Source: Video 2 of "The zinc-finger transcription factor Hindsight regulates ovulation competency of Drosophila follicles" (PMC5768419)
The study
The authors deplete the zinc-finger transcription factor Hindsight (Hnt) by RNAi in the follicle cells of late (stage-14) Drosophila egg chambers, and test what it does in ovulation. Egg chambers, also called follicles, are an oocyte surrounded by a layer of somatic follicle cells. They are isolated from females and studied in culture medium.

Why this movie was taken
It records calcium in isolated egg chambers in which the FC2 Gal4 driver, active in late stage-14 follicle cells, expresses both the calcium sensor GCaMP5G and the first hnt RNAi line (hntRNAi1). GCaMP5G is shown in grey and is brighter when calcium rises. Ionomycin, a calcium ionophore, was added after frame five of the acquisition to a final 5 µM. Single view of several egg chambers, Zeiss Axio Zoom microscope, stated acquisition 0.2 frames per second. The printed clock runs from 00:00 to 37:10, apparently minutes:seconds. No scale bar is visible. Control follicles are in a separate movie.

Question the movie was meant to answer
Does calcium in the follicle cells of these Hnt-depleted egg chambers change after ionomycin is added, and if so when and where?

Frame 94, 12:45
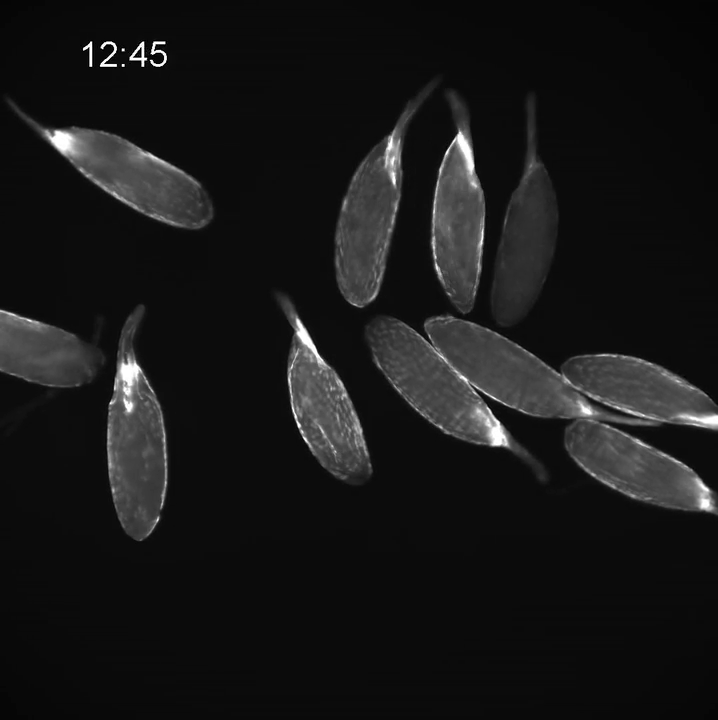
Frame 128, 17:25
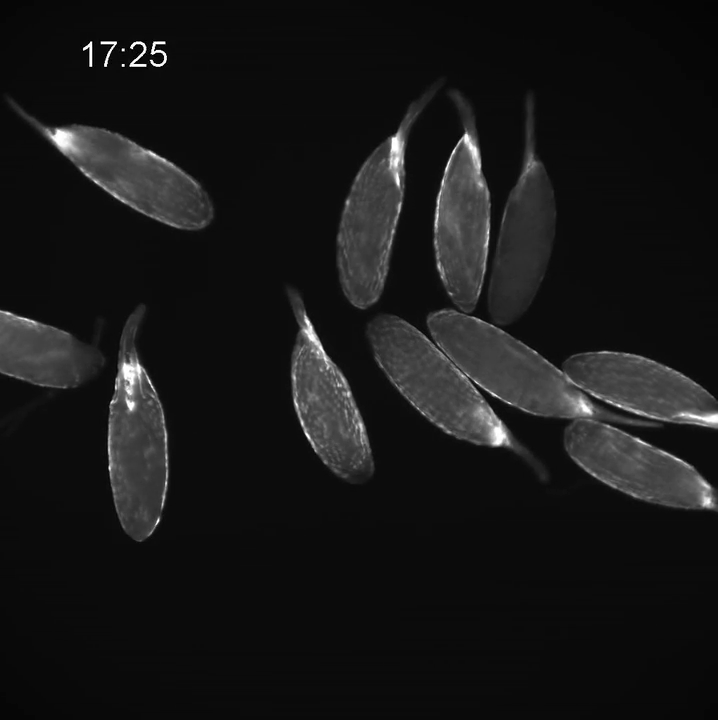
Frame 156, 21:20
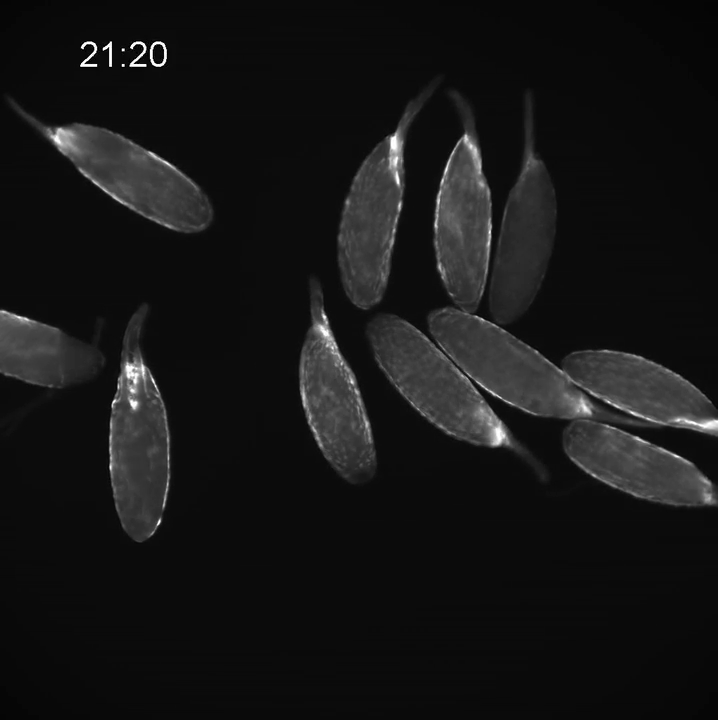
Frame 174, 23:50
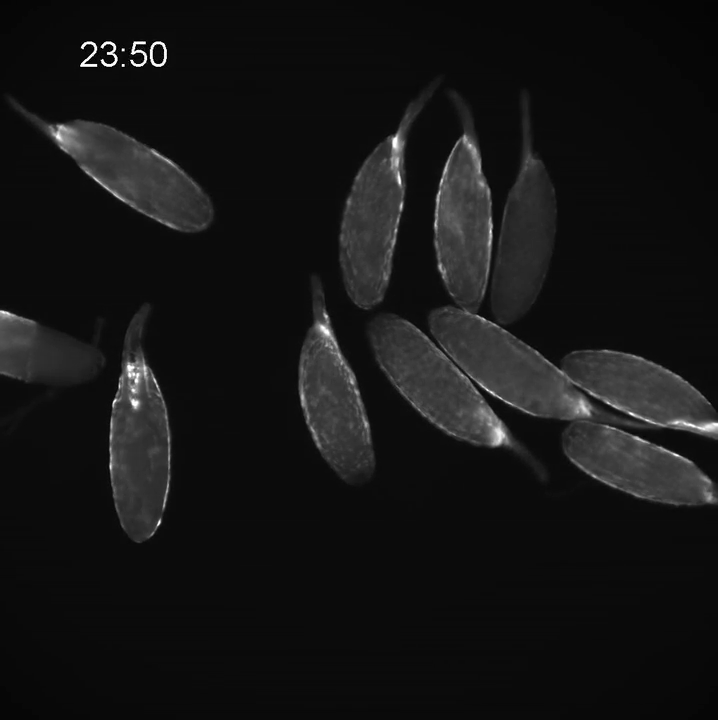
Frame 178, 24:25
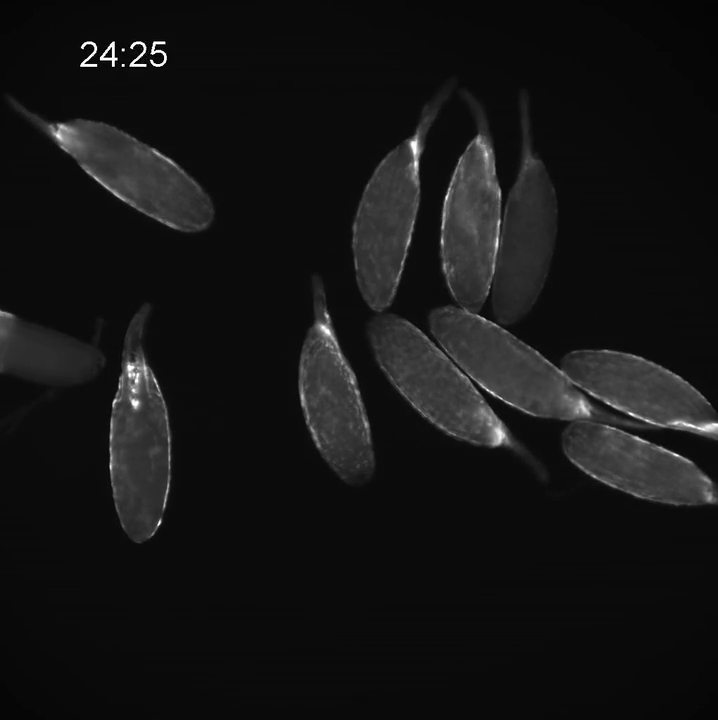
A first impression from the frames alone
One Hnt-depleted follicle sheds its visible cell layer, and the bared end may be posterior. Seen: from about 13:20 a sharp layer edge draws back over a stationary egg. It moves slowly at first, then ever faster, and by about 24:50 the egg in view is bare. It starts only after this follicle's own calcium rise. Established: normal rupture begins at the posterior and needs Mmp2, which Hnt promotes. Inference: if the blunt bared end is posterior, forced calcium may allow rupture-like release with little Hnt, through residual Mmp2, incomplete knockdown or contraction alone. If the thin projections are dorsal appendages, this is probably peeling from a damaged anterior end. The acceleration suggests that resistance falls as attachments give way or as the sheet passes the widest part of the egg.

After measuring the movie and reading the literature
A torn fly follicle peels backwards under calcium
In 1 of 11 fly follicles in this movie the visible cell coat withdraws from what looks like the front end, already bare when first seen, so this is most likely a damaged coat contracting and not normal ovulation, which starts at the rear.

What is missing comes first. There is no recording without ionomycin, no inhibitor, no bright-field view of the poles and no view of the far end. What follows concerns 1 of 11 follicles in this movie, and its cause is inferred.

A stage-14 Drosophila follicle normally releases its egg by opening its cell coat at the posterior; the coat is then squeezed toward the dorsal appendages at the front. The first reader saw one Hnt-depleted follicle lose its coat and asked whether the bared end was posterior.

The shedding is real. The layer edge moves over an egg whose tip stays within half a pixel from frame 87 to 179. It lies 17 px from the tip at frames 87-90, 30 px at 128, 52 px at 165 and 73 px at 174, and the visible egg is bare by 181-182. Speed rises about tenfold. The edge moves by about frame 90, earlier than stated. Texture inside the sheet moves too, less so further from the edge: the sheet shortens by 15-23% over frames 99-150 while a landmark on the egg moves a quarter pixel. That suggests contraction, though the tracker was not run on an unpeeled follicle.

The bared end looks like the front. From the first frame it carries two thin, splayed, dim projections and a terminal knob, as naked dorsal appendages and a micropyle would look. Intact neighbours have one sheathed stalk and a smooth posterior. The coat was ragged before ionomycin. So it withdraws from the appendages, the reverse of ruptures or retractions in 4 of 5 other movies; front-first peeling appears in 0 of 5. The reader named this alternative, and the pixels favour it. Whether peeling began only after the calcium rise cannot be told, because the edge is invisible while the sensor is dim.

The rest is already explained. Fig. 6H plots about 40% ionomycin-induced rupture for this genotype, so release with little Hnt is not new. Slow-then-fast shedding is the published course of intact ruptures in PMC4608792, and a normal rupture in video 1 accelerates too.

What remains is small: in one follicle a Hnt-depleted coat with a free edge shortened and slid off after forced calcium. A probable torn follicle in video 3 kept its coat, so a free edge is probably not sufficient. One caution follows: the earlier assay counts more than 80% loss of covering, with no direction in the quoted definition, so a peeling torn follicle could be scored as ruptured. How often is unknown.

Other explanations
1. Posterior rupture with little Hnt (the reader's preferred version): about 4%. Against: projections and knob at the bared end; opposite direction to the ruptures or retractions in videos 1, 3, 4, 6. For: no bright field confirms the pole.
2. Both ends open, the coat sliding off as a sleeve, perhaps with residual Mmp2 at the hidden posterior: about 10%. Not excluded; the posterior is outside the field.
3. Passive peeling of a damaged coat, independent of calcium: about 5% on its own, and it may contribute. For: no no-drug movie, edge invisible while calcium is low. Against: internal shortening and timing.
4. Signal loss, focus or drift without movement of cells: about 1%. Against: rim and texture travel together, tip fixed.
Acceleration: the widest-part idea fits weakly. Width is 50 px at 40 px from the tip and plateaus at about 55 px from 64-80 px, while speed rises before and along the plateau. Falling resistance is untested. Acceleration is not special: in a normal rupture in video 1 the bare area is 1,618 px2 at frame 76, dips to 1,420 at 88, then 2,301 at 140 and 4,622 at 150 (segmentation failed at 144-149).

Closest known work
PMC4608792 (Deady & Sun 2015; opened in passages) is nearest. Same: isolated stage-14 follicles, OA or 5 uM ionomycin, coat shed as a sheet, 'very slow initial speed', about 10 min for the first half and 4 for the rest, 13.1 +/- 5.0 min in total; the acceleration here and its roughly 12.5 min duration over the visible part match that. Rupture there is defined as >80% loss of covering; the quoted definition does not mention direction. Different: there the coat leaves the posterior and gathers at the appendages; here it leaves the appendage end. Left as new: only the direction, in one probably damaged follicle.
PMC5768419 (source; opened): about 40% ionomycin rupture in this genotype; no anterior peeling found.
PMC4335033, PMC6065002, PMC8285897 (not opened; search abstracts only): posterior trimming and rupture.
Five searches returned no report of front-first peeling, in titles and abstracts only.

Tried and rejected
First edge tracker failed because the tip finder caught the neighbouring follicle; replaced in a check. Drift, focus jumps and repeated frames checked. Looked for anterior peeling in five other movies, by sampled frames. The cut-off bottom follicle of video 1 kept its coat. The left-edge follicle of video 4 drifted in with a bare rounded end without appendages, so it is not a repeat. Video 1 bare-area segmentation failed at frames 144-149 and after 152. Not run, and no calls remain: shortening tracker on an unpeeled follicle; measured edge in the probable torn video 3 follicle.

